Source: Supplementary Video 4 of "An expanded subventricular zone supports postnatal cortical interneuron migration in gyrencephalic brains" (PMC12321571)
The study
The authors compare the subventricular zone, the cell-rich layer along the wall of the lateral ventricle, in newborn brains of several mammals. They call its enlarged form the Arc and study its young neurons with staining, RNA sequencing and slice culture.

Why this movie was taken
To watch living cells in and near the Arc. Newborn (P0) piglet brain was cut into 300 µm coronal slices, kept in culture, and injected in the Arc with a virus carrying GFP (according to the text, a CMV-GFP adenovirus). Green is GFP in infected cells; it is not specific to one cell type. Single confocal view of the dorsal side of the Arc, 10x objective. The white line is the Arc boundary; the cell-dense region, at lower right, is the Arc. Coloured dots mark individual cells picked out by the authors. Frames are 25 min apart according to the methods; the movie spans 34 h. Scale bar 50 µm. The caption of Video 5 is worded identically; file order points to Video 4.

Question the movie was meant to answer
Do labelled cells in and around the Arc move after birth and, if so, in what direction and how?

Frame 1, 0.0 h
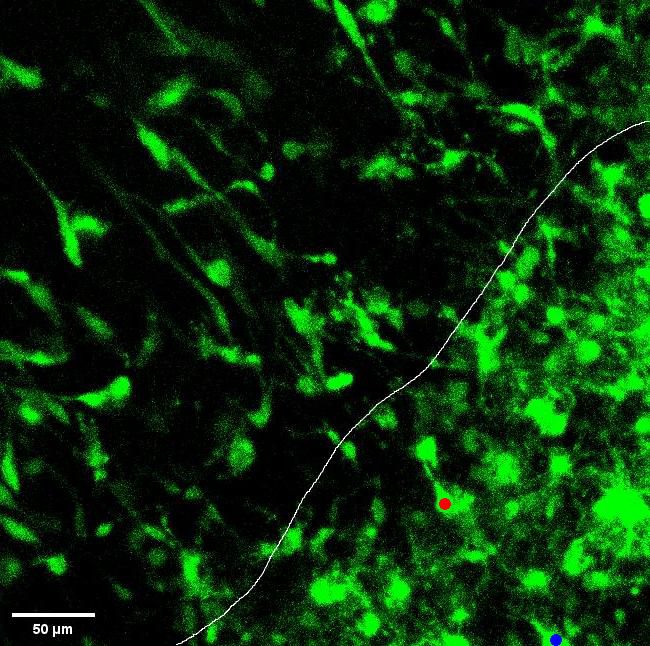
The Arc is an enlarged subventricular zone beside the lateral ventricle, still packed at birth with progenitors, glia and young neurons. In other developing brains, young neurons leave such zones by extending a leading process, then pulling the nucleus and soma after it in steps, often along radial glial fibres, vessels or one another. This slice tests whether cells in the newborn piglet still do this, and whether they leave the Arc, circulate within it or stay put. The adenovirus drives GFP from a broadly active promoter, so it reveals cell shape but not identity.

At the start, infected cells crowd the Arc, where somata and short processes overlap in a dense mesh. Across the boundary, labelled cells are sparser and many are spindle-shaped, with one or two long, thin processes. Several of these lie roughly parallel, running away from the Arc, which suggests a shared scaffold or route, though some lie at other angles. Such bipolar shapes suit migrating neurons, but glial fibres or immature glia could look similar. Both marked cells begin inside the Arc, one about 70 µm from its border and joined by a thin process to a neighbouring soma; which cell owns it is unclear. A single frame cannot show whether any cell is moving.

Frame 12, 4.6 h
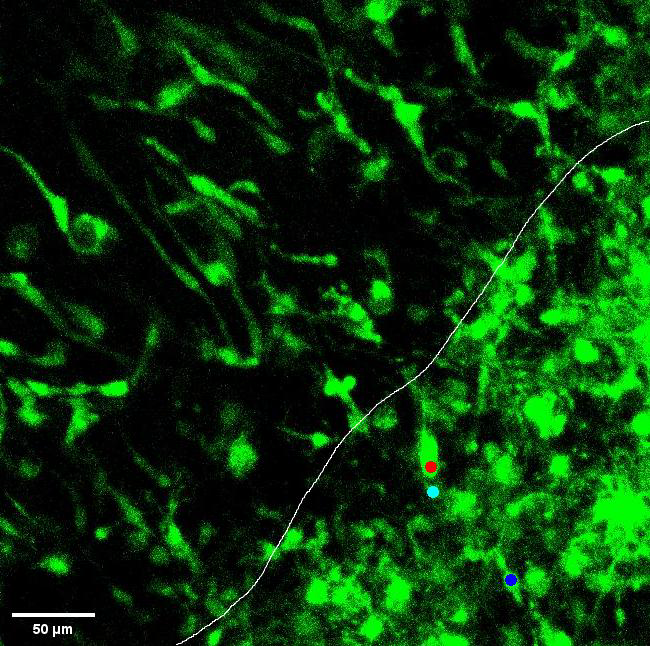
The cells here are motile, and they advance in bursts rather than at a steady creep. The blue-marked cell travels about 45 µm through the Arc toward its border, most of it before 2.5 h, with thin processes along its path. The red mark rides a compact body that stays almost still, slides roughly 15 µm toward the border between 1.7 and 2.5 h along the thin process linking it to the soma ahead, then nearly stalls against that soma. The soma ahead holds its place and merely looks longer at the back once the body arrives. The marked body is therefore more likely a separate cell's soma, moving along its own leading process, than the rear of the soma ahead being retracted, though overlapping GFP leaves both possible. A process also reaches from the far side of the pair toward the border and could belong to either cell. A third, newly marked cell follows a similar route, but its faint GFP hides its shape.

Outside the Arc, two unmarked spindle cells move the opposite way, about 35 and 60 µm toward the border, so traffic is not simply outward. Nearby somata stay put, arguing against slice drift. Stop-and-go movement suits young neurons, probably driven by cytoskeletal pulling on the nucleus, but GFP cannot confirm identity.

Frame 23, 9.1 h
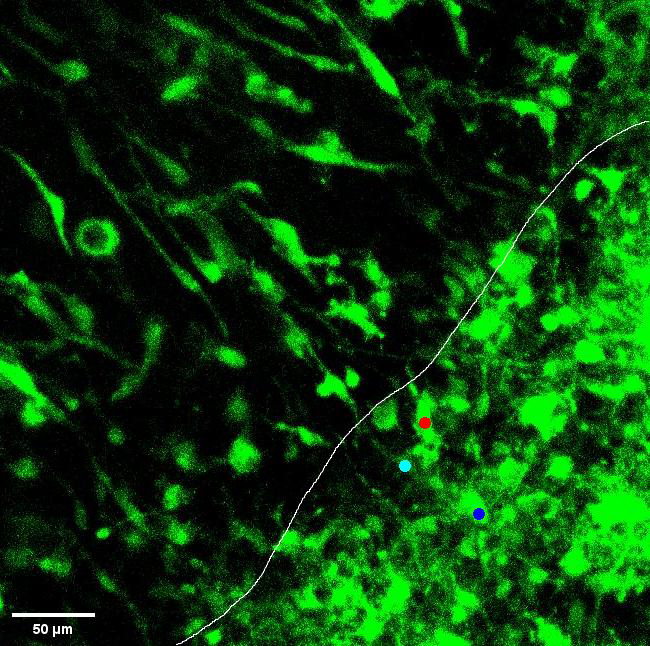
Cells on both sides of the border keep moving in steps, and one outside the Arc shows the order of a step. This spindle cell holds its soma nearly still until 6.6 h while a leading process reaches toward the Arc; the soma then advances about 40 µm along that line by 8.3 h and slows. Such reach-then-follow movement fits neuronal migration, probably by pulling the nucleus into the process. A second spindle cell also nears the Arc, while a third backs away about 25 µm as its broad soma narrows. Stationary somata nearby make slice drift unlikely.

Within the Arc, all three marked cells approach the border. Blue covers about 45 µm in two bursts around a pause; cyan shifts more gradually. Red advances mostly between 6.6 and 8.3 h and emerges on the border side of the soma it lay against, which is still where it was at 0 h. Red is therefore probably a separate cell that has slid past a stationary one. None has crossed.

Outside, one cell rounds up at 6.6 h, lengthens by 7.5 h and forms two lobes by 8.3 h that persist at 9.1 h. That order favours division over blebbing or death, although the soma already had a bright and a dim half, so two overlapping cells remain possible.

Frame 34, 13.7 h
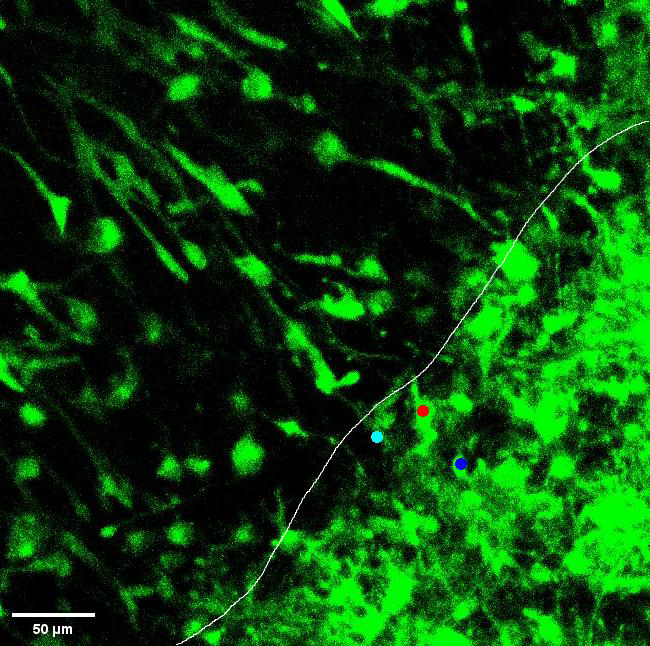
Migration here runs both ways, and the reach-then-follow step now appears in a cell leaving the Arc's vicinity. This spindle cell, outside the border, holds its soma still until 10.8 h while a process lengthens away from the Arc. The soma then slides about 40 µm along it by 13.7 h. In doing so it parts from a short, bulb-tipped piece that has sat in the same place since 0 h, before this cell arrived, so the piece belongs to a neighbour or older debris and is not a shed rear. A second spindle cell also retreats about 40 µm. The two lobes of the cell that had rounded up are separate bodies by 10.4 h and stay close together, as the daughters of a division would.

Farther along the border, a long process extends toward the Arc, then a swelling moves about 40 µm into it while a round body stays put. A nucleus advancing would fit, but the earlier double outline suggests two overlapping cells separating.

Inside the Arc, bursts are not synchronized: cyan advances early, then slows near the border; blue pauses until about 12 h, then moves some 25 µm; red barely shifts. Each cell's timing therefore probably depends on its own cytoskeletal cycle or local contacts. None of the three has crossed.

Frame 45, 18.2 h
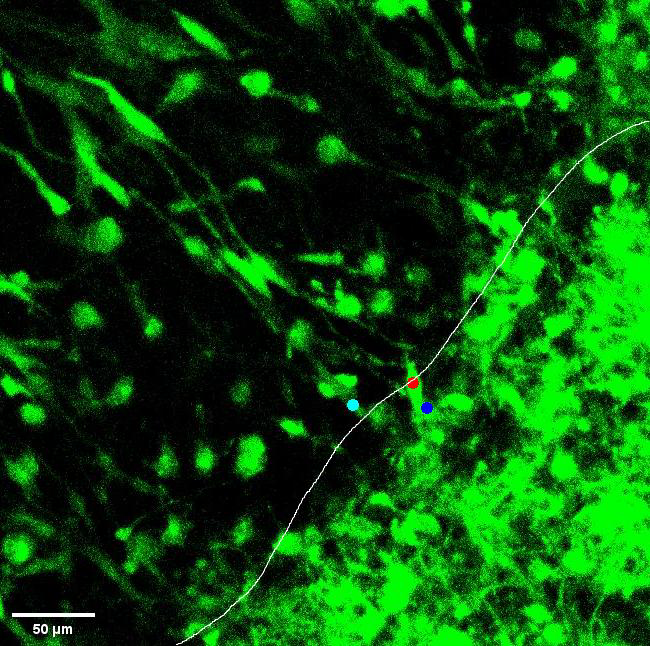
The first marked cell has now left the Arc, showing that newborn tissue can release cells outward. Cyan covers about 25 µm and crosses near 16 h. Blue surges about 25 µm between 14.5 and 15.8 h, then slows behind red, which lingers until 17.4 h before moving roughly 10 µm onto the border, with a process already reaching beyond it. This slowing may reflect crowding or contact at the edge, but the overlapping GFP hides the cells' junctions.

Outside, outward traffic strengthens. One spindle cell extends its leading process about 30 µm by 14.5 h, then its soma springs forward a similar distance within an hour, as expected if cytoskeletal pulling moves the nucleus. Two neighbours also withdraw from the Arc; one slides onto another soma along shared thin processes, a possible scaffold.

Farther along the border, the swelling travels to the Arc while the round body stays put, favouring the separation of two overlapping cells. Outward movement therefore predominates here but is not exclusive.

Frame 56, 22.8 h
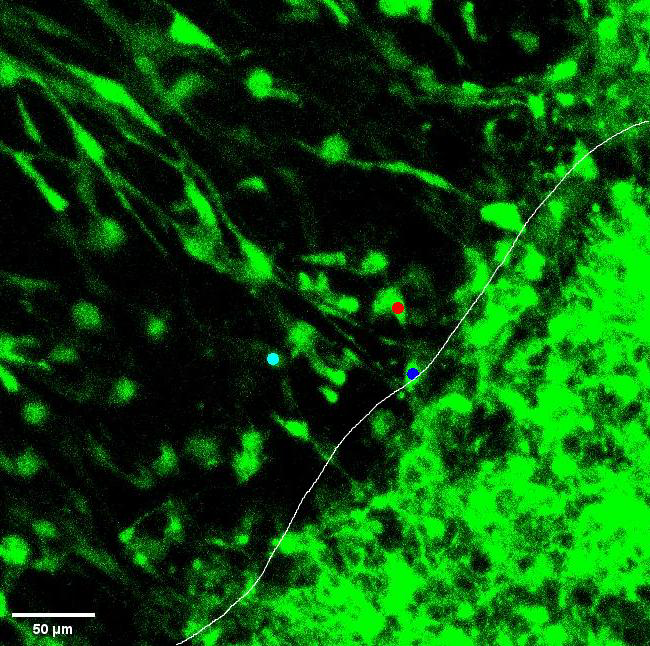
All three marked cells have now left or reached the edge of the Arc, and they part ways there. Red moves about 45 µm outward, mainly in two bursts, before 19 h and again near 20.5 h, until it lies against another soma. Blue advances some 15 µm onto the border by about 19 h, then nearly halts. It halts even though red has vacated the spot, so simple blocking by red is unlikely. A thin, beaded strand links the pair, possibly red's trailing process or blue's leading one, and fades by 22.8 h. Cyan keeps a steadier pace, covering about 55 µm past stationary somata, but its weak GFP hides its mechanics.

In the aligned group outside, one of two overlapping spindle cells slides about 40 µm outward, mostly after 21 h, while its partner stays. They therefore move individually, probably along a shared scaffold.

Farther along the border, a spindle soma moves outward along a long process toward the round body, leaving a bright soma behind. This may be the earlier inbound swelling reversing course, though overlap there leaves its identity uncertain.

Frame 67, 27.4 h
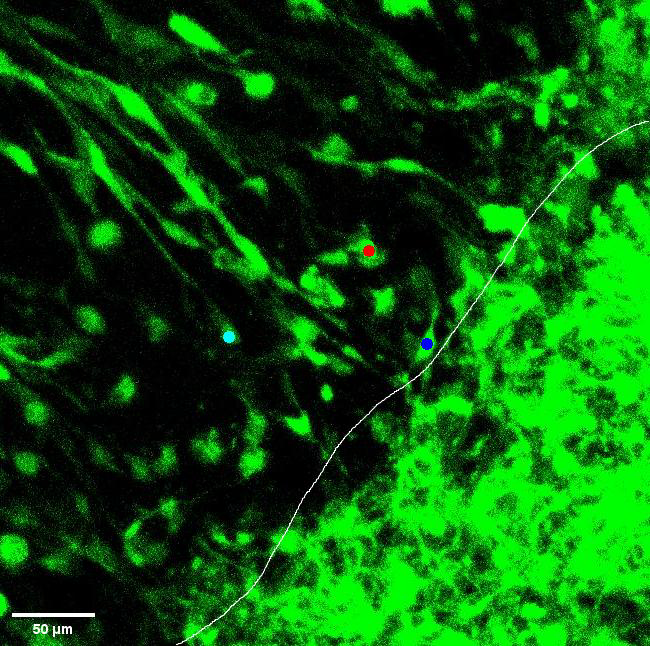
The cell that stalled at the border now makes its move, and it extends a process along a new line before its soma commits to it. Blue's soma shifts about 20 µm to just outside the Arc, and a thin process appears ahead of it by 24.9 h. By 25.7 h this curves for some 40 µm, leaving the border obliquely, and the soma then holds still. This looks like the reach phase of another step, probably a growth cone testing for contacts while the nucleus waits.

Red continues outward by nearly 40 µm, separating from the soma it lay against and reaching the next one. Neighbours may serve as footholds, though overlapping GFP blurs its outline. Cyan covers about 30 µm and now lies at the end of a faint process aligned with the spindle group, so it may be joining that route.

Within that group, two spindle somata drift about 15 µm toward the Arc while a fainter one draws outward by roughly 10 to 15 µm. Aligned processes therefore seem to support travel in both directions, with nearby somata stationary.

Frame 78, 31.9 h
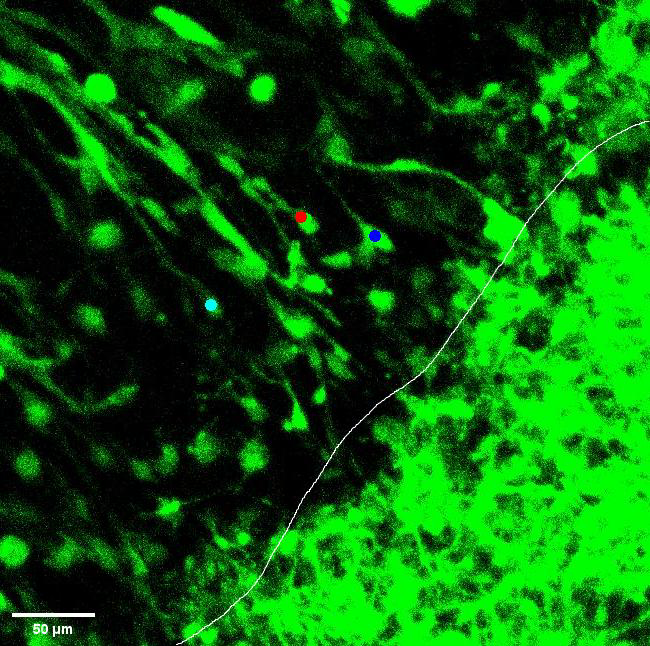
Blue now completes the step it had prepared, so the curved process seen earlier was probably its leading process and its route. Its soma follows that line, at first obliquely to the border, then bends almost straight outward, covering about 70 µm by 31.1 h before stopping. A thin process now points away from the Arc, as expected if the cell is starting another reach.

Red slides almost 20 µm off the soma it had reached, pauses from about 29 to 30.3 h while a process extends ahead, then advances some 25 µm by 31.9 h. It ends behind a line of labelled somata and thin processes parallel to the spindle group, perhaps using them as a track. Part of that line is moving the other way: a spindle cell reaches a process toward the Arc near 27.8 h, and its soma follows by about 30 µm. Cyan moves about 20 µm along its faint process, mostly before 31.1 h.

Within the group, one spindle soma moves outward about 15 µm. Another slides outward while its rear process thins and breaks into beads, then becomes round by 31.9 h. Rounding before division or before death would both fit, and the beads may only mark the withdrawn process. Stationary neighbours still argue against drift.

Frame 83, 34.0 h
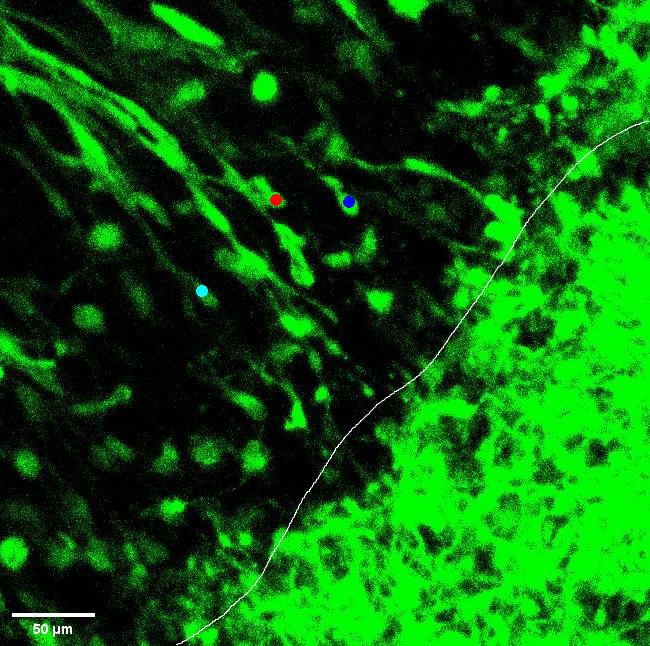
The cell that had rounded among the spindle group did not die in place and probably divided. By 32.3 h a roundish and an elongated body lie end to end where one sphere had been, and by 32.8 h they are two slim bodies about 25 µm apart along the group's axis, still separating. This order fits a bipolar cell dividing, with daughters stretching back onto the same scaffold. Without a chromosome marker, a second cell overlapping it remains possible.

Blue holds still until 32.8 h, then travels about 25 µm along the process it had extended outward, another reach-then-follow step. The crescent of GFP it uncovers is most likely a neighbour, because a labelled body occupied that spot before blue arrived. Red moves almost 20 µm, mostly between 33.2 and 33.6 h, onto the line of somata ahead, consistent with its use as a track. Cyan creeps about 10 µm. Stationary neighbours argue against drift. All three marked cells end outside the Arc, still heading outward.

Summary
The newborn Arc still holds motile cells, and some leave it. They move in steps: a leading process reaches ahead while the soma waits, then the soma advances along it. In other systems, actomyosin and dynein move the nucleus in this way (PMC7490296); here the motor is inferred. From 0 to 14 h, the marked cells move through the dense Arc in unsynchronized bursts, red apparently sliding past a stationary soma. Cyan crosses the border near 16 h and red after about 18 h. Blue reaches the line near 19 h, almost halts, and clears it only by about 25 h. Blue then reaches obliquely away from the border, follows that process and turns outward by 31 h. Net displacements are roughly 290 µm (blue, 34 h), 210 µm (red, 34 h) and 205 µm (cyan, 1.7 to 34 h). Outside, spindle cells travel both ways along parallel processes, probably a shared scaffold. Stationary neighbours argue against slice drift. Two cells outside the Arc round up and then appear as two bodies (6.6 to 10.4 h and 31.9 to 32.8 h), probably dividing.

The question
Partly answered. Labelled cells clearly move after birth, and all three marked cells pass from inside the Arc to outside it (9.1, 18.2, 27.4 and 34.0 h). Outward travel predominates among cells followed, but the authors chose the marked ones, and unmarked spindle cells move toward the Arc at 4.6 and 9.1 h and again between about 23 and 32 h. The mode is stepwise reach-then-follow, best seen outside the Arc at 6.6–8.3 and 10.8–13.7 h, and in blue from 24.9 to 31.1 h. The movie does not establish that these are neurons, what fraction leave, their destination, or how cells move within the Arc, where overlapping GFP hides processes. In infant human Arc slices, adenovirus-GFP cells moved in the same way and stained for doublecortin afterwards (PMC5436574), which makes a neuronal identity plausible here.

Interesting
First, the border may be a decision point. Blue stalls there for several hours, then takes a different path from cyan. This could reflect changed matrix or guidance cues, or crowding. Confidence is low to moderate, since few cells were followed. Dwell times and turning angles of many unselected cells, with cue or adhesion blockade, would test it.

Second, the parallel processes outside look sparse at 0 h but form thicker, near-continuous strands by 34 h. Migrants may be assembling a chain, but GFP brightness roughly doubles both there and in the Arc, so accumulating label could simply reveal existing fibres. Neonatal microminipigs have both candidate scaffolds, radial glial fibres and vessels (PMC13163217). Confidence is low. Sparse two-colour labelling, followed by staining for doublecortin, glia and vessels, would separate these.

Third, two cells outside the Arc probably divide, one of them within the migratory group, so proliferating precursors may share the route. In rodents, postnatal neuroblasts divide while migrating (PMC8583928), but in the infant human Arc the few Ki67-positive cells were mostly OLIG2-positive and none expressed doublecortin (PMC5436574), so dividing glial precursors are a strong alternative. Confidence is moderate to low because overlapping cells could mimic division. A live histone reporter, then doublecortin, OLIG2 and Ki67 staining of the tracked products, would test it.

